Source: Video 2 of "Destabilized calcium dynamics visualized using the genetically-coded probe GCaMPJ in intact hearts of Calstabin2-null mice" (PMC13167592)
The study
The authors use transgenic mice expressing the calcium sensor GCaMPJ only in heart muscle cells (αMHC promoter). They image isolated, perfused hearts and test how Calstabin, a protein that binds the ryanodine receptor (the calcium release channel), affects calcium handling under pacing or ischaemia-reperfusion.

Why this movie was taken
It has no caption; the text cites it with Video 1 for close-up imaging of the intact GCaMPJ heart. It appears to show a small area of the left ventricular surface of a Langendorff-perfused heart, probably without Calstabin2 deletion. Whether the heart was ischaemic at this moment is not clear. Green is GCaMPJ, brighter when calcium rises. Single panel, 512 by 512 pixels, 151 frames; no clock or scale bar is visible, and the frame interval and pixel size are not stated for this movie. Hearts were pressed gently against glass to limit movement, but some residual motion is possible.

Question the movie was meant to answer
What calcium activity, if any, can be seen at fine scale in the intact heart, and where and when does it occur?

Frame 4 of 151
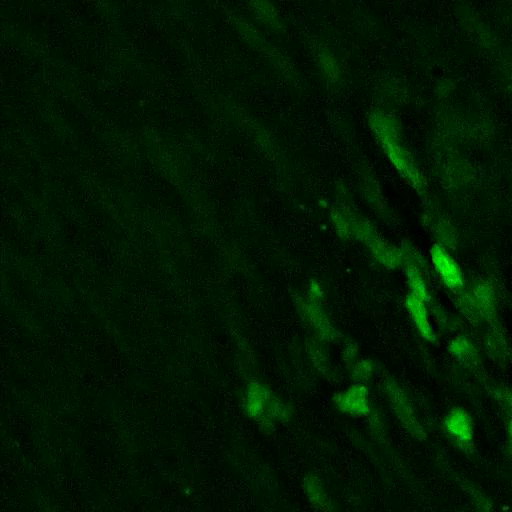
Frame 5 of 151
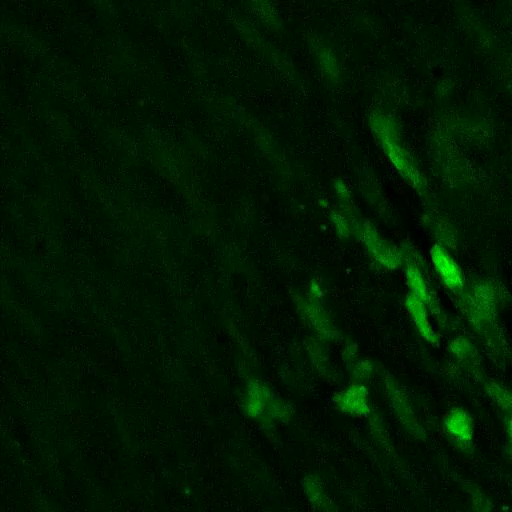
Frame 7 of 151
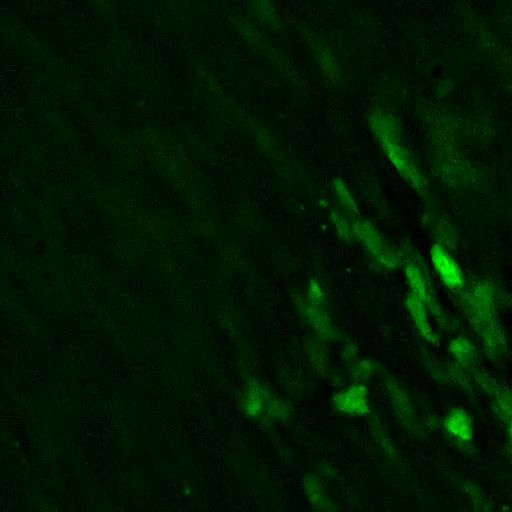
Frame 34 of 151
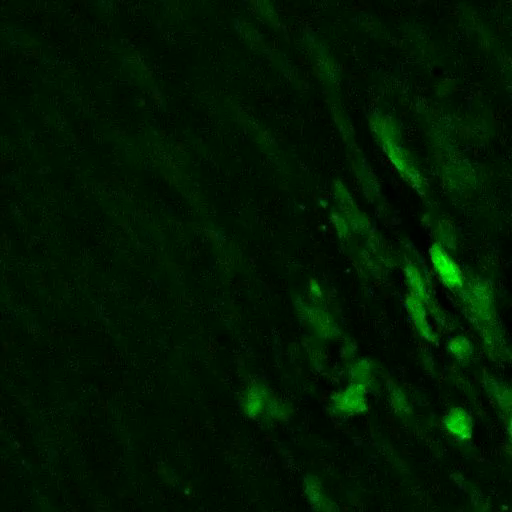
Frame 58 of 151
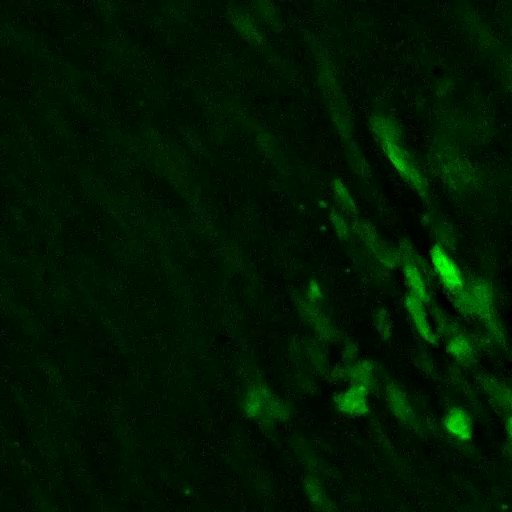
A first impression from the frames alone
The bridging cell may discharge about once per three cycles of the pair. In the sampled frames the bridging cell is strongly lit near frames 4-7, 39, 56, 69-73, 91 and 108, and weakly near 22. That is roughly every 17 frames, about three times the pair's 5.3-6.0 frame cycle. Several discharges begin at the end facing the pair. Repeated triggers meeting a slowly recovering store would give 3:1 locking, which would be an unusual graded block between intact-heart myocytes. The pattern seems to break after frame 108, and around frame 98 a wave entered from the other neighbour, so chance similarity of periods is a real alternative.

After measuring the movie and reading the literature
Neighbouring heart cells show no three-to-one lock
A heart muscle cell that seemed to fire once for every three calcium waves in the cells beside it does fire about that often, but its eight firings show no fixed timing relative to those waves.

The missing tests came first: with eight discharges, a loose 3:1 relation cannot be tested well, and no other movie offers a second case. What can be said is that the tight lock proposed by the first reader is absent.

In this close-up of a mouse heart surface, many muscle cells flash with repeated calcium waves. A curved cell appeared to light once per three waves of a brighter pair beside it, as if most waves failed to cross. Its discharges are real: eight clear waves, on average every 18.4 frames, against 26 waves every 5.7 frames in the pair's upper cell. The field drifts by about one pixel and the analysed traces are not saturated.

The timing does not support a lock. Six of seven intervals span 2.7 to 3.6 pair cycles and the last 4.2, no closer to whole numbers than chance. Phases scatter against all four pair sites (R 0.28-0.52), while the same method finds the pair's two members locked to each other (R 0.74). None of 48 ways of marking onset reached p<0.05, the nearest being 0.057. Three of eight discharges follow the pair's wave closely, with 2.6 expected. Three of eight clearly start inside the cell and run toward the pair; four starts cannot be resolved.

A ratio near three is ordinary here: sites across the field repeat every 6 to 31 frames, and 52 of 777 site pairs too distant to touch have such a ratio. The best reading is a cell on its own spontaneous rhythm. That cause is inferred; voltage, coupling and store filling were not measured.

Some results point the other way. Power is only 44-49% if jitter is one frame. Pair intervals that contain a discharge are slightly short (p=0.09). Timing against the upper-left neighbour looks roughly two to one in two tests (p=0.015 and 0.023) but not in two others (p=0.127 and 0.13), uncorrected. So freedom from that neighbour is not established. Light may also cross from the pair at frame 53.

The paper uses this movie only to show localized events and calls neighbouring domains unsynchronized. Asynchronous waves confined to single cells are known in injured perfused rat hearts (PMC9842683), and occasional crossing between cells is known as well (cited in PMC4290493). Nothing positive is left as new.

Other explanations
1. Graded 3:1 block from the pair (about 3%). For: mean near 3 cycles, 3 hits. Against: phase scatter, chance hits, internal starts in 3 of 8, first event 1.1 frames before the pair-top arrival.
2. Occasional, unlocked ignition across the junction, frame 53 the best case (about 8%). For: kymograph and frames 51-54. Against: hits not above chance; junction pixels may mix overlapping cells.
3. Timing linked to the upper-left neighbour, near 2:1 (about 7%). For: cycles 2.01, 2.02, 1.82, 1.40, 2.09, 1.76, 2.25; interval shuffle p=0.015; earliest-arrival onsets R=0.66, jitter p=0.023. Against: half-rise onsets jitter p=0.127; hits 3 of 8, 1.3 expected, p=0.13; about five references were tested, uncorrected; several bridging events begin while the neighbour's next wave is only starting at its far end. This is the measurement that most opposes full independence; it does not support the pair as driver.
4. Motion, bleaching or display artefact (<2%): travelling fronts with about 1 px drift.
5. Overlap in depth of two cells at the upper part of the bridge: waves descending from (335,182) end near (363,236) while waves from the lower segment reach about (354,217). Overlap is inferred; it would explain the upper-end starts in the first reader's list and is compatible with the main reading.

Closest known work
Nearest: PMC9842683 (opened, passages): saponin-treated perfused rat hearts; repetitive waves asynchronous among myocytes, staying within each cell, frequency falling with time. Same: unsynchronized single-cell waves in an intact heart. Differs: rat, saponin, fluo4; no frequency-ratio test.
PMC4290493 (opened, passages): intact mouse heart, triggered transients; its discussion cites earlier work that wave transmission between adjacent cells has low probability at baseline and rises with isoproterenol or calcium overload. So occasional crossing would not be new either.
PMC6062622 (opened, passages): rat trabeculae with isoproterenol and caffeine; release in adjacent cells first scattered, later synchronized; no ratio locking.
PMC3656860 (not opened, abstract opening): theory of spontaneous release timing.
A search for n:m locking between cardiomyocytes found nothing relevant. What is left as new: nothing positive, only this negative test.

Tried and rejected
Traces at 12 sites and kymographs; phase tests against four pair sites and the upper neighbour, two surrogate kinds, with first-seven subset; hit count, start-site map, power; field-wide null (site 458,346 is noise-driven and some sites share a cell); Videos 1 and 3 (uninformative); 48 onset variants, earliest-arrival onsets, reverse effect on the pair (-0.39 frame, p=0.09), power of the jitter test. The 2:1 relation to the upper neighbour was not accepted: two tests favour it (p=0.015, 0.023), two do not (p=0.127, 0.13), none corrected for multiple references.

